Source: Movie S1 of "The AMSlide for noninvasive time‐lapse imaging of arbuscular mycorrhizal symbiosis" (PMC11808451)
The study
The authors build a 3D-printed, coverslip-bottomed growth chamber (AMSlide) in which intact plants grow in sand with arbuscular mycorrhizal fungi, so that living roots can be imaged by confocal microscopy without uprooting. Inside root cortical cells these fungi form arbuscules, tree-like nutrient exchange structures.

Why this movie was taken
It is the high-frequency example among time-lapses made over different time scales. A rice root colonised by Rhizophagus irregularis, grown in AMSlide 3, is shown. Green is eGFP-SCAMP, a plant protein expressed under its native promoter that marks the plasma membrane and the peri-arbuscular membrane of colonised cells; the fungus itself is not labelled. Magenta is autofluorescence. The field includes cells hosting young and collapsed arbuscules, but the frames do not label which is which. Single panel; each frame is a maximum intensity projection of the entire arbuscule, taken about every 1 min for about 45 min (printed clock 0.00 to 44.09 min). Scale bar 20 µm.

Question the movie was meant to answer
How does the eGFP-SCAMP signal behave over minutes in cells hosting arbuscules of different developmental stages?

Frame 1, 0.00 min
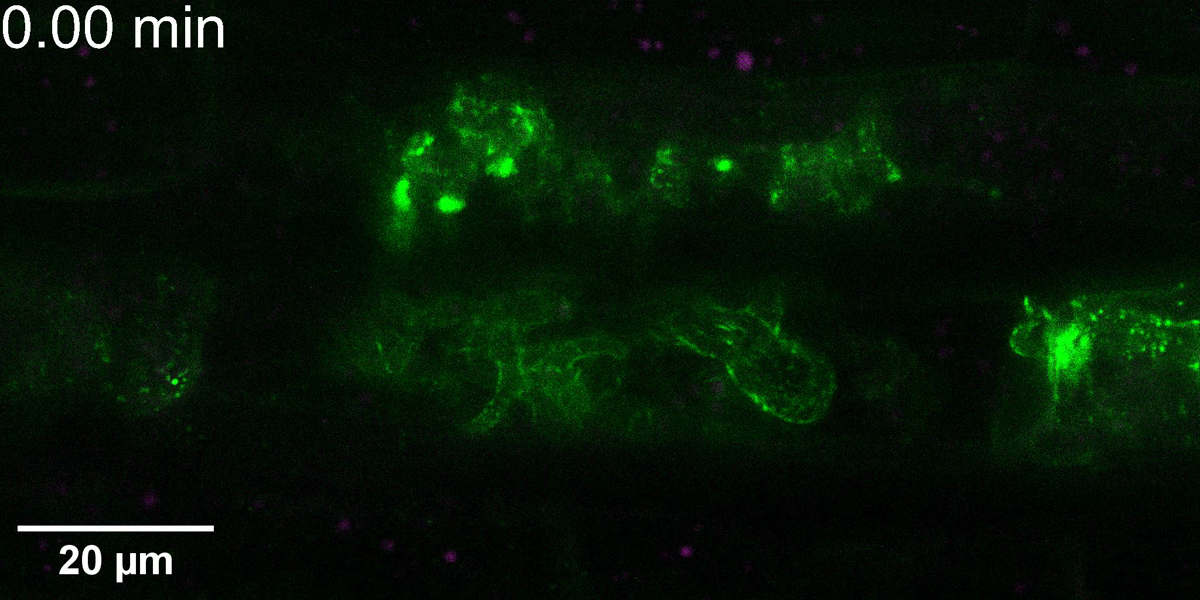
Living rice cortical cells are hosting *Rhizophagus irregularis*, each wrapping the branching fungus in its own peri-arbuscular membrane, across which phosphate and other minerals pass to the plant and lipids and sugars to the fungus. The plant builds this membrane by secretion. SCAMPs in other plant cells cycle between the plasma membrane, trans-Golgi network and secretory vesicles, so eGFP-SCAMP can report both host membrane and its traffic. Most rice arbuscules grow and collapse within one or two days (PMC13282384), so neighbouring cells can be at different stages. The experiment asks whether their membranes also behave differently over minutes.

At the start, eGFP-SCAMP is arranged differently from cell to cell. In the lower row, membrane outlines branch-like and sac-like shapes, consistent with host membrane around thick fungal branches, though the fungus itself is unlabelled. The cell at the far right holds a dense accumulation with strands running from it, a small rounded outline and many separate puncta, probably vesicles or endomembrane compartments. In the upper row, the membrane forms irregular clumps and compact bright bodies. With this same reporter, coarse outlined branches mark young arbuscules, retracted clumps mark early collapse, and a surrounded mass with scattered spots and transvacuolar strands marks late collapse (PMC13282384). On that scheme the lower row is probably young and the upper row collapsed, while the far-right cell is less clear: spots suit late collapse, but a growing trunk also concentrates the marker at its tip.

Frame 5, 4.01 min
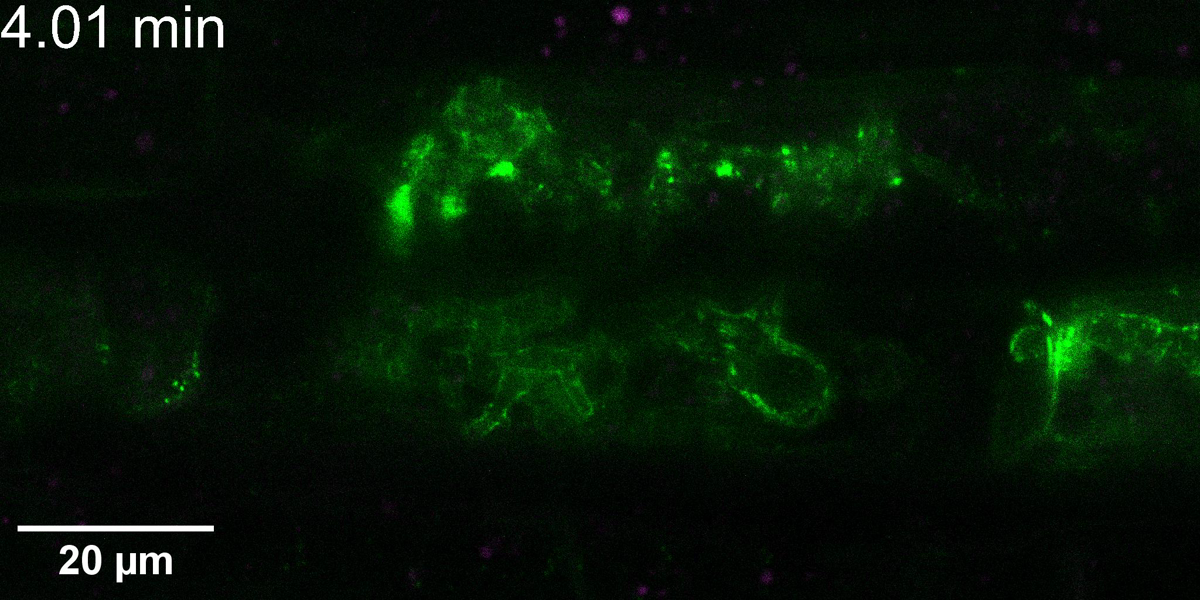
Cytoplasm is moving around membrane frameworks that mostly hold their place. In the far-right cell, the scattered puncta rearrange from minute to minute and thin out, leaving a beaded line along the cell's upper side. The dense accumulation narrows into streaks, while the rounded outline beside it persists. This suits vesicles or endomembrane compartments carried by actomyosin-driven streaming. In tobacco cells, Golgi stacks and carrier vesicles average 0.6 to 1.5 µm per second (PMC4591342), so one-minute sampling cannot follow single puncta or show whether any fuse with the peri-arbuscular membrane.

The upper row is active too. Its compact bodies keep their places, but the one at the left end roughly doubles in bright area while its neighbour spreads into a less distinct patch. This could be membrane accumulating at one site or more of the body coming into view. Small puncta become more distinct between the bodies, and faint strands beyond the right-hand clump change course every minute, probably cytoplasmic strands. If these arbuscules are collapsed, their host cells are evidently still alive, so puncta movement alone will not separate the stages.

In the lower row, the branched and sac-like membranes keep their overall shape. The sac's sharper rim and emptier interior may reflect a small focus shift rather than membrane remodelling.

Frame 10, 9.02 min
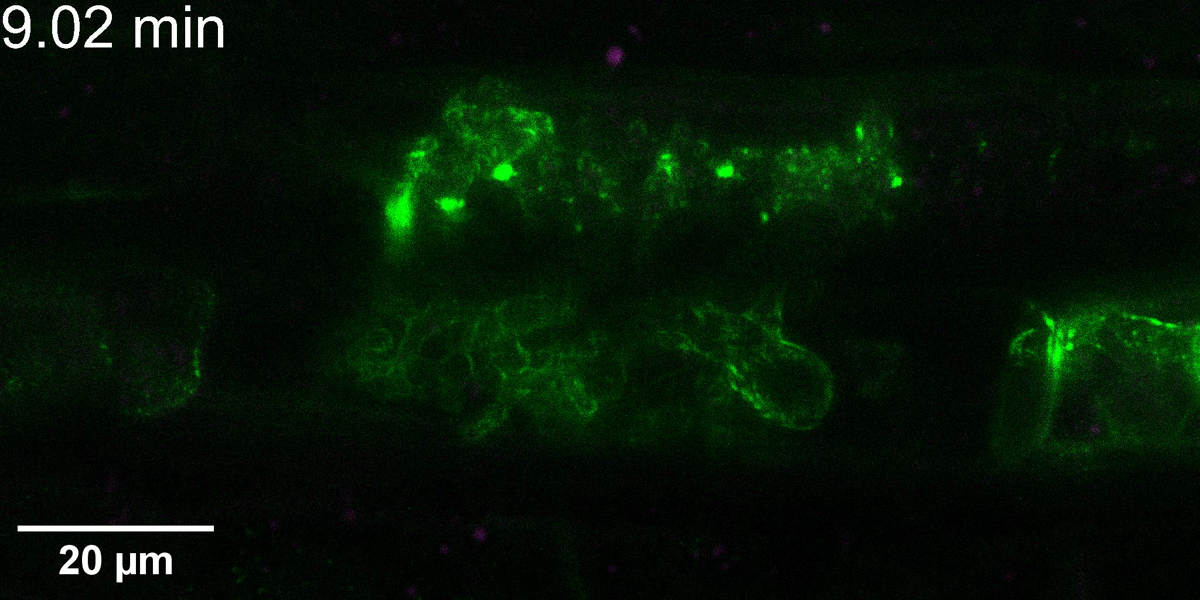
Two timescales are separating within these host cells: cytoplasmic membranes rearrange within a minute, while the membranes framing the arbuscules change more slowly. In the far-right cell, the haze around the dense accumulation clears, leaving parallel streaks and a few distinct puncta, and the beaded line along the upper side joins into a more continuous one. At 7.01 min this cell also carries a large bright body at its far end and another along its lower side, where a short chain of smaller puncta lay a minute before. The lower one is gone a minute later, as expected if streaming carries endomembrane clusters through, though their route is not resolved.

The rounded outline beside the streaks, stable earlier, opens into an arc, through either membrane rearrangement or a change in depth. In the lower row, the sac holds its form around a nearly empty face. Of its branched neighbour's two straight, paired outlines, one blurs while the other still shows a closed tip. That could be slow remodelling of peri-arbuscular membrane, but a focus drift would also do it.

The upper row's compact bodies remain anchored, though the left one is still enlarging and its neighbour tightens again into a bar, while small puncta shift around them. Position is therefore steadier here than shape.

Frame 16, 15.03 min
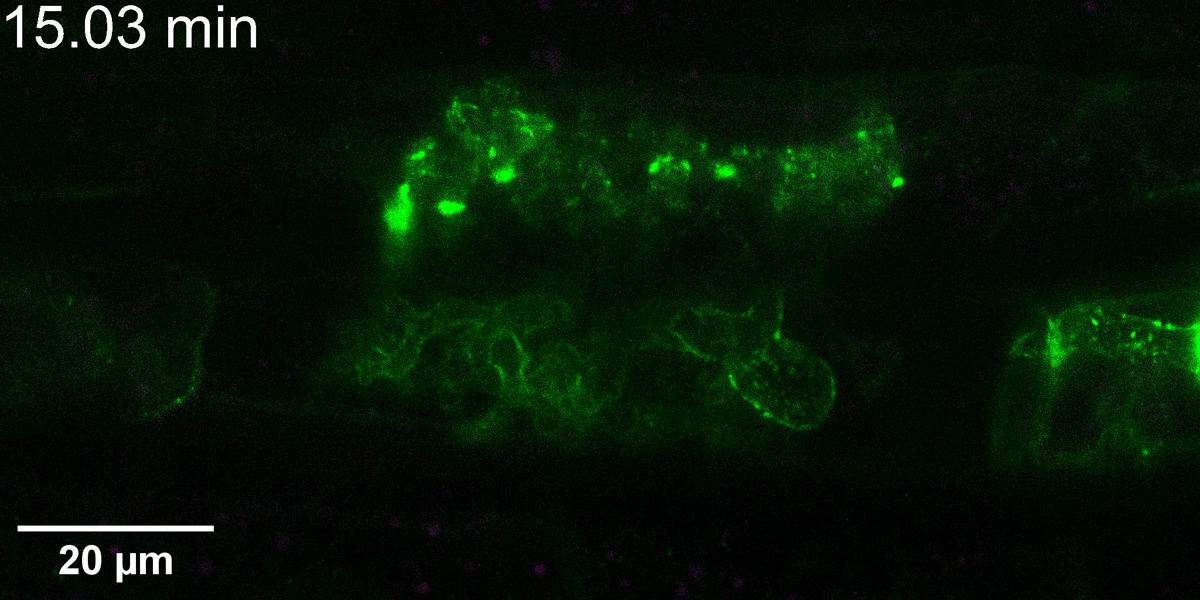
A compact eGFP-SCAMP compartment is travelling through the upper row, among bodies that stay fixed. It appears at the lower edge of the right-hand clump at 9 min, hovers there, jumps about 7.5 µm between 11 and 12 min to lie against the fixed compact body, then joins the central cluster by 13 min and stays around it to 15 min, taking these sightings to be one body. Moving in bursts and then pausing is how Golgi and endosomal compartments travel in other plant cells (PMC6558636), so this is probably endomembrane carried along actin. Anchored and mobile compartments therefore coexist within this group, which keeps the link between motion and stage open.

The far-right cell's cytoplasm keeps moving: puncta beneath its upper line multiply and change places each minute, while the parallel streaks blur into one wedge. A large bright mass appears at its far end between 14.03 and 15.03 min, echoing the body seen at 7.01 min and fitting clustered endomembrane carried by streaming.

In the lower row, eGFP-SCAMP puncta spread again across the sac's face, which carried similar puncta at the start and was nearly empty by 9 min, while its outline stays the same. They could be vesicles or membrane patches at the host membrane. Other branch outlines beside it sharpen as the paired ones blur, so a slow depth change bringing the near face back into view is at least as likely.

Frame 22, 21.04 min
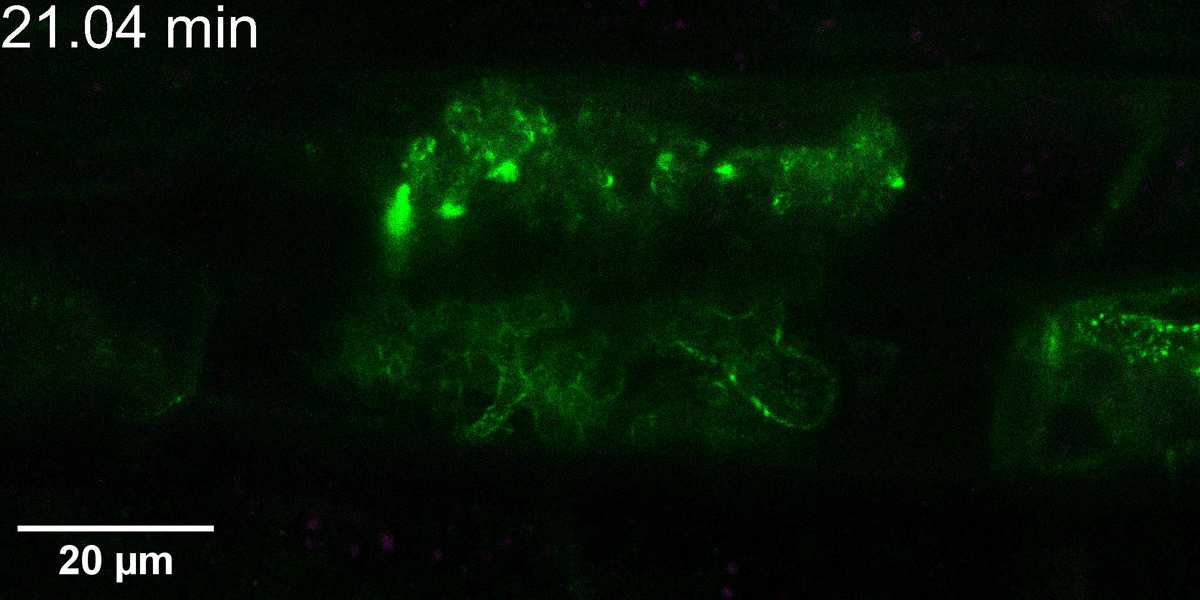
Puncta in the far-right cell are now lingering as a group. The mass at its far end shrinks within two minutes and is gone by about 18 min, as expected of passing endomembrane, while puncta crowd beneath the upper line and stay there, though individuals still change places. This could be a cytoplasmic pocket rich in trans-Golgi or endosomal compartments, perhaps supplying nearby host membrane, but no fusion is resolved. The wedge beside them narrows and dims.

In the upper row, the travelling compartment leaves the central cluster. A bright body sits on the cluster's left side at 16 min, lies below it at 17 to 18 min, dims until it cannot be picked out at 20 min, and a similar body is bright again about 3 µm farther on at 21 min. The cluster's own paired spots fade over the same minutes and begin to return at 21 min, so its apparent break-up is partly this departure and partly a passing loss of signal. The large bodies at the left end and the compact one right of centre hold fast. Beyond this group, transient strands at changing angles suggest streaming in an adjoining cell.

The lower-row sac loses many of its surface puncta and part of its rim, while straight paired outlines return in its branched neighbour. That reversal favours shifting depth over lasting membrane remodelling.

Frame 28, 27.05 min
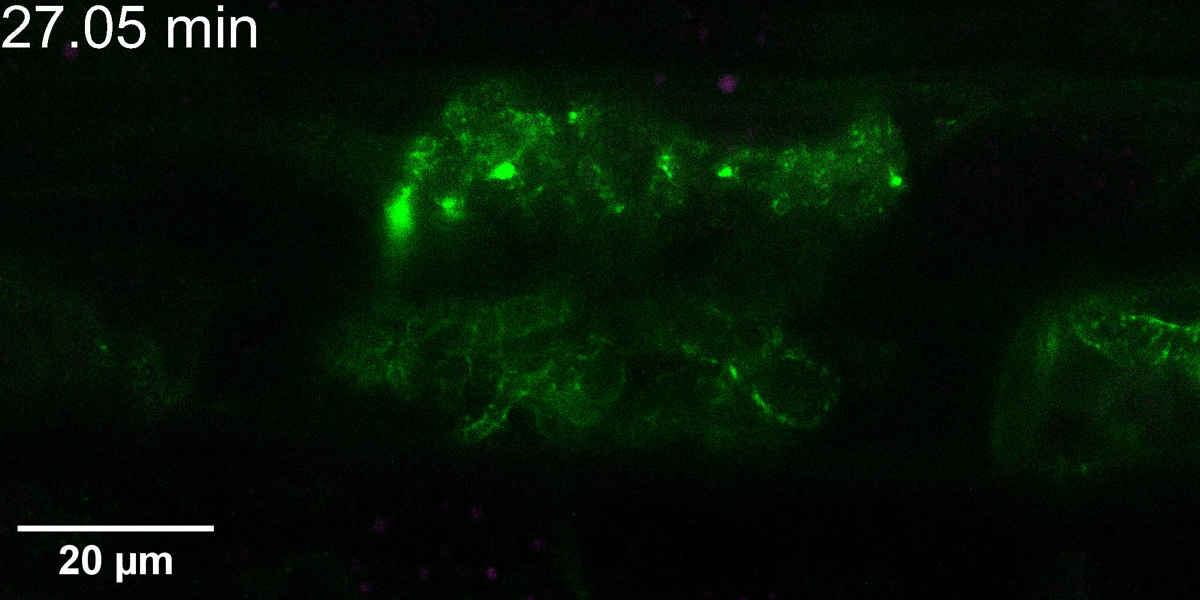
The host-membrane frameworks are coming back to arrangements they held about 20 minutes ago, which points to stable membrane seen at a shifting depth. Around 25 to 27 min the upper row's left end, the lower-row branches and the sac each resemble their own appearance at about 5 to 7 min: the left body's neighbour spreads into a patch, the paired branch outlines are crisp and the sac again has a clear rim. Separate cells would hardly remodel and restore themselves in step, so a shared movement of the root or focus is the simplest cause.

The travelling compartment does not follow that pattern. The upper-row body shifts about 7.5 µm in six minutes toward the cell's upper edge, more than half of it in one jump between 24 and 25 min. If it is the body followed since 9 min, its net journey is about 22 µm. Bursts between pauses suggest transport along actin with tethering.

In the far-right cell, a lower outline becomes clearer from 22 to 27 min and meets the upper line in a tapering pocket, while the puncta inside rearrange, then dim and thin out. The cytoplasmic pocket I proposed may instead be host membrane around a broad fungal branch, with puncta on or near its surface; the depth shift could expose such an edge without new membrane forming. Strands beyond the upper row still come and go within a minute.

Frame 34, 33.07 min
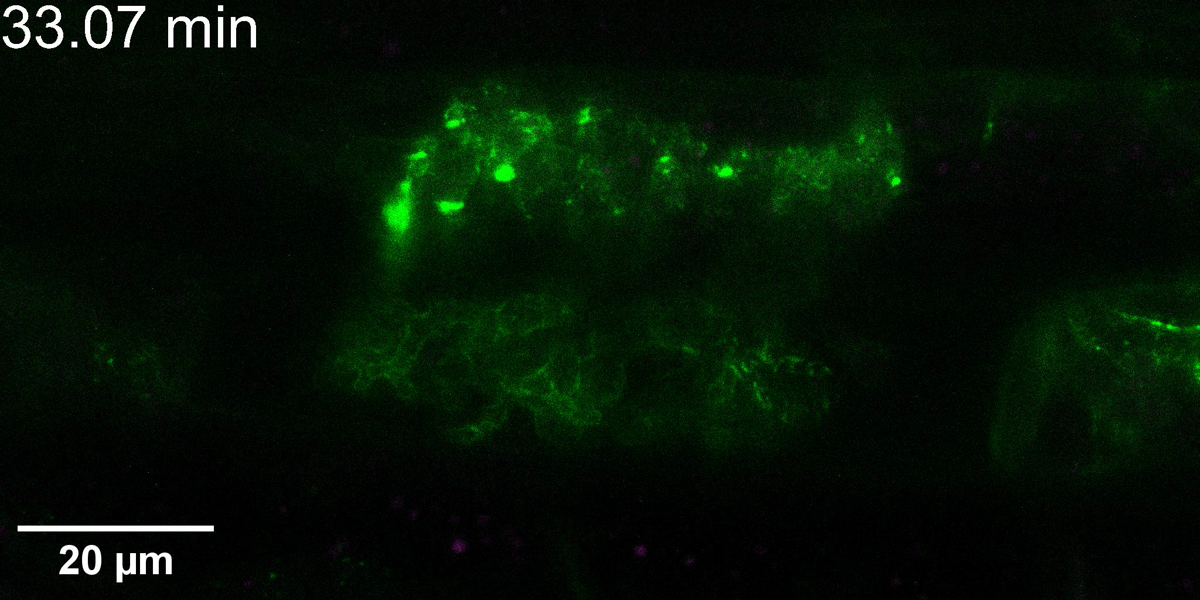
The upper row's anchored membrane is repeating itself rather than condensing. By 30 to 33 min the left body's neighbour is again a sharp bar and the whole left end closely matches its arrangement at 10 to 12 min, while the lower-row branches do the same more loosely. The shared change in depth explains this better than endosomes clustering or membrane folding around fungal remnants, and it means the underlying framework has hardly altered.

Some changes do not repeat. A compact body appears at the left end at 29 min, where none was seen in the earlier cycle, and wanders about a micrometre, and the travelling compartment lingers near the upper edge, drifting back by about 2 µm. Both are probably mobile endomembrane. In the lower row, the sac's smooth rim gives way to short bars and puncta, although it was continuous at the matching time near 12 min. Its near surface may be coming into view through a slower drift, or its membrane may be becoming patchy.

In the far-right cell, the upper line persists while the pocket's puncta thin and its lower outline fades. A bright body sits at the pocket's inner tip at 30 min only, and bright masses at the far end at 28 and 32 min each last one frame, again suiting streaming endomembrane. Strands beyond the upper row keep changing course.

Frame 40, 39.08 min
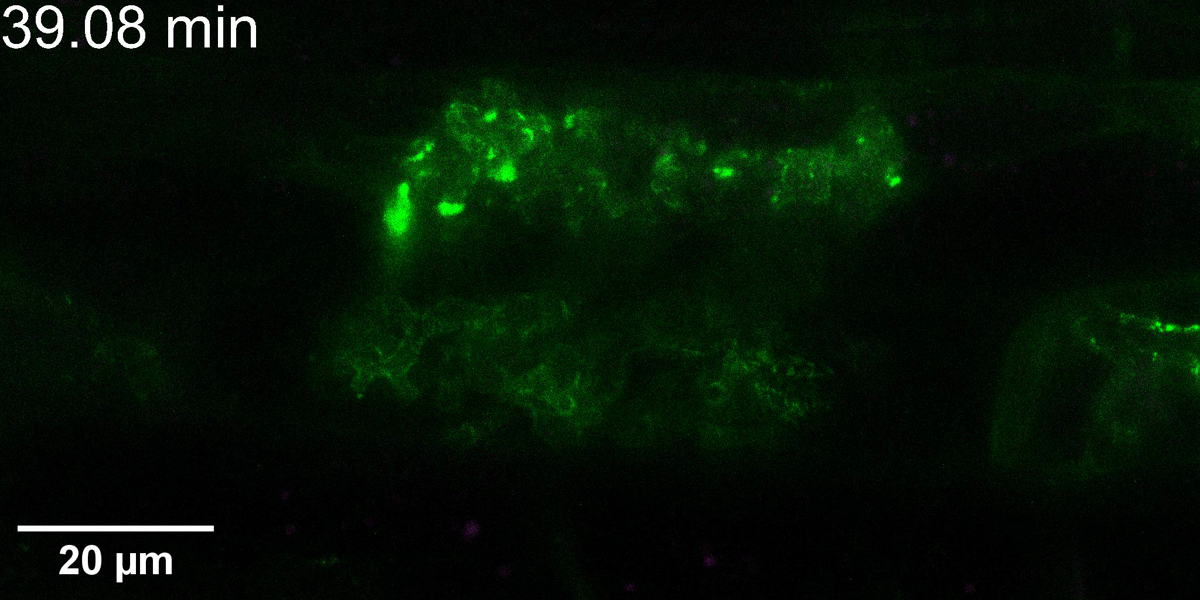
The travelling eGFP-SCAMP compartment in the upper row is coming to rest. Near the upper edge it shifts about 1.7 µm between 33 and 35 min, then stays within roughly half a micrometre to 39 min, assuming it is one body. Intermittent actin-based transport followed by tethering would fit. The large left body and its bar-shaped neighbour stay anchored.

The central cluster's paired spots give way to a looped outline by 39 min, and the right-hand clump changes from granular haze to finer contours. Both recall their appearance near 18 to 21 min, so these are probably standing loops of host membrane around fungal branches or remnants, brought back into view rather than newly formed.

In the lower row, the branch with the straight paired outlines fades to a remnant by about 36 min while a lobed group of outlines brightens at the opposite end from the sac. The same branch blurred near 12 to 16 min and recovered, so this need not mean that its membrane has been lost. The sac keeps its patchy face. In the far-right cell, the upper line breaks back into beads as puncta shift below it, and strands beyond the upper row still reroute each minute, consistent with continuing streaming.

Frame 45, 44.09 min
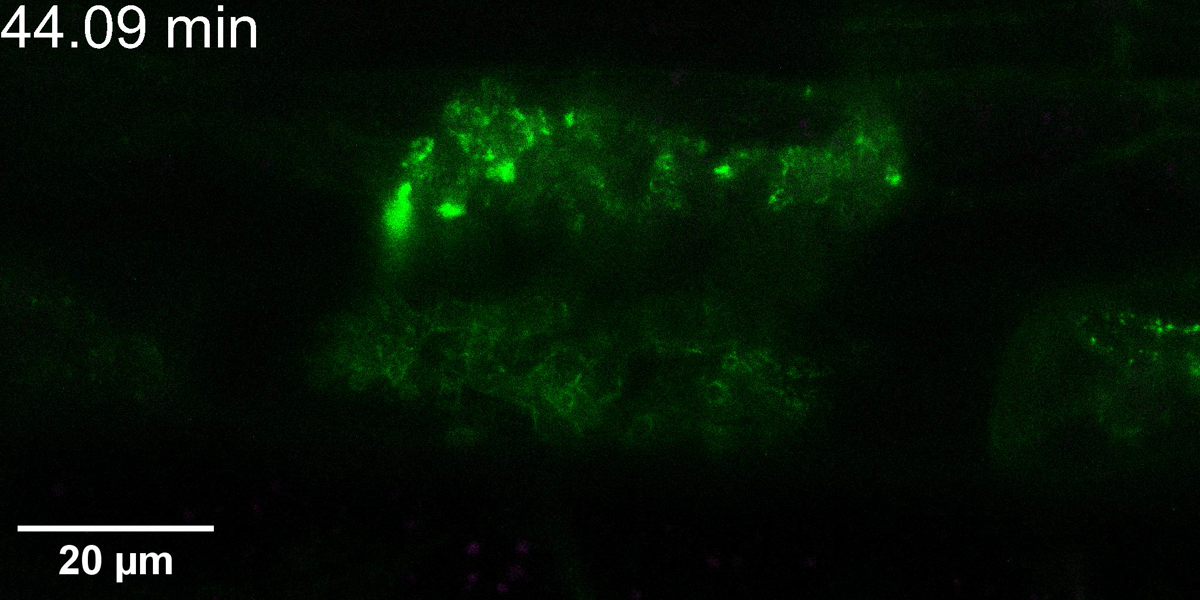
Tethered and moving compartments now sit side by side in the far-right cell. One punctum at the inner end of its tapering pocket holds position for five minutes, while others rearrange and settle along both edges, retracing the lower outline that had faded. This strengthens the idea that puncta lie on or beside membrane bounding a fungal branch, although a thin cytoplasmic layer would look the same.

The upper row's large bodies stay anchored, and the travelling compartment near its upper edge holds within about half a micrometre, as tethering predicts. The left end closely matches its state at about 20 min, so this membrane has kept its form through two passes of the shared depth change. Beyond this row, strands arch, fork and straighten within minutes, so streaming continues to the end.

In the lower row, the sac's bars soften into finer mesh, and a small ring seen beside it near 18 to 21 min is visible again, perhaps host membrane around a fine branch. The paired-outline branch, due back by now if depth alone were cycling, does not return, so a slower drift or real loss is added on top.

Over 44 minutes, eGFP-SCAMP thus reports restless endomembrane around steady host-membrane frameworks. The cells differ in pattern, but no arbuscule is clearly seen to collapse, and the differences cannot be assigned to stage from motion alone.

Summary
Rice cortical cells house the fungus inside host-made peri-arbuscular membrane, the exchange surface for minerals, lipids and sugars. Secretion and endocytosis can renew it, and eGFP-SCAMP reports both this membrane and mobile endomembrane.

Throughout the movie, puncta and strands rearranged within a minute, fitting cytoplasmic streaming, while larger frameworks held. In the far-right cell, a dense accumulation at 0 min narrowed to streaks by 9 min, was a faint wedge at 21 min and had nearly gone by 33 min. Puncta crowded a tapering pocket around 21 min, thinned by 33 min and lined its edges at 44 min. In the upper row, several large compact bodies stayed anchored for 44 min, while one compartment, if the sightings are the same body, travelled about 22 µm in bursts between 9 and 27 min and then stalled. In the lower row, the sac kept a continuous rim until about 28 min, then showed bars at 33 min and mesh at 44 min. The upper-row membranes, lower-row branches and sac all returned to earlier arrangements after about 21 min, most closely at the upper row's left end. Because separate cells did this together, much of the apparent remodelling is probably a shared change in depth. No arbuscule clearly collapsed or formed.

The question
The movie answers this partly. It shows that eGFP-SCAMP behaves differently between structures: upper-row bodies hold position (0 to 44 min), lower-row outlines change texture and largely recover (5, 15, 25 min), and the far-right cell's puncta reorganise each minute (clearest from 15 to 27 min). By the published stages for this reporter, outlined coarse branches suit young arbuscules, clumps suit early collapse, and scattered spots with transvacuolar strands suit late collapse (PMC13282384). The upper row is therefore probably collapsed and the lower row young. The 4-hourly movie from this study, in which arbuscules condense into compact bright bodies over 12 hours, supports this. On those assignments, both stages keep a stable framework over minutes, and rapid traffic is clearest around the collapsed group and in the far-right cell, whose stage is uncertain. With few cells and no fungal marker, the link to age stays open, and one-minute sampling misses vesicle fusion.

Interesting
First, a compartment crosses the upper row by jumps of up to 7.5 µm in a minute, with pauses. A cell probably hosting a collapsed arbuscule still runs active transport, perhaps helping recycle membrane. I am fairly sure of the motion, less of the single identity. Faster imaging, endosomal markers and actin inhibition would test this.

Second, the far-right cell loses nearly half its signal over 44 min while the upper row gains about a quarter. Uniform bleaching cannot do both. Local dispersal of an endomembrane store is possible, but the far-left cell dims equally as its outline changes, so drift or tilt is at least as likely. Full z-stacks with a plasma-membrane reference would separate these.

Third, the lower-row sac's rim becomes bars and mesh and a paired-outline branch fades without returning on the 21-min pattern. Peri-arbuscular membrane could be forming patches or fine-branch domains, but confidence is low because slow drift remains. A phosphate transporter marker such as PT11, confined to fine branches (PMC13282384), and a fungal wall stain would distinguish them.

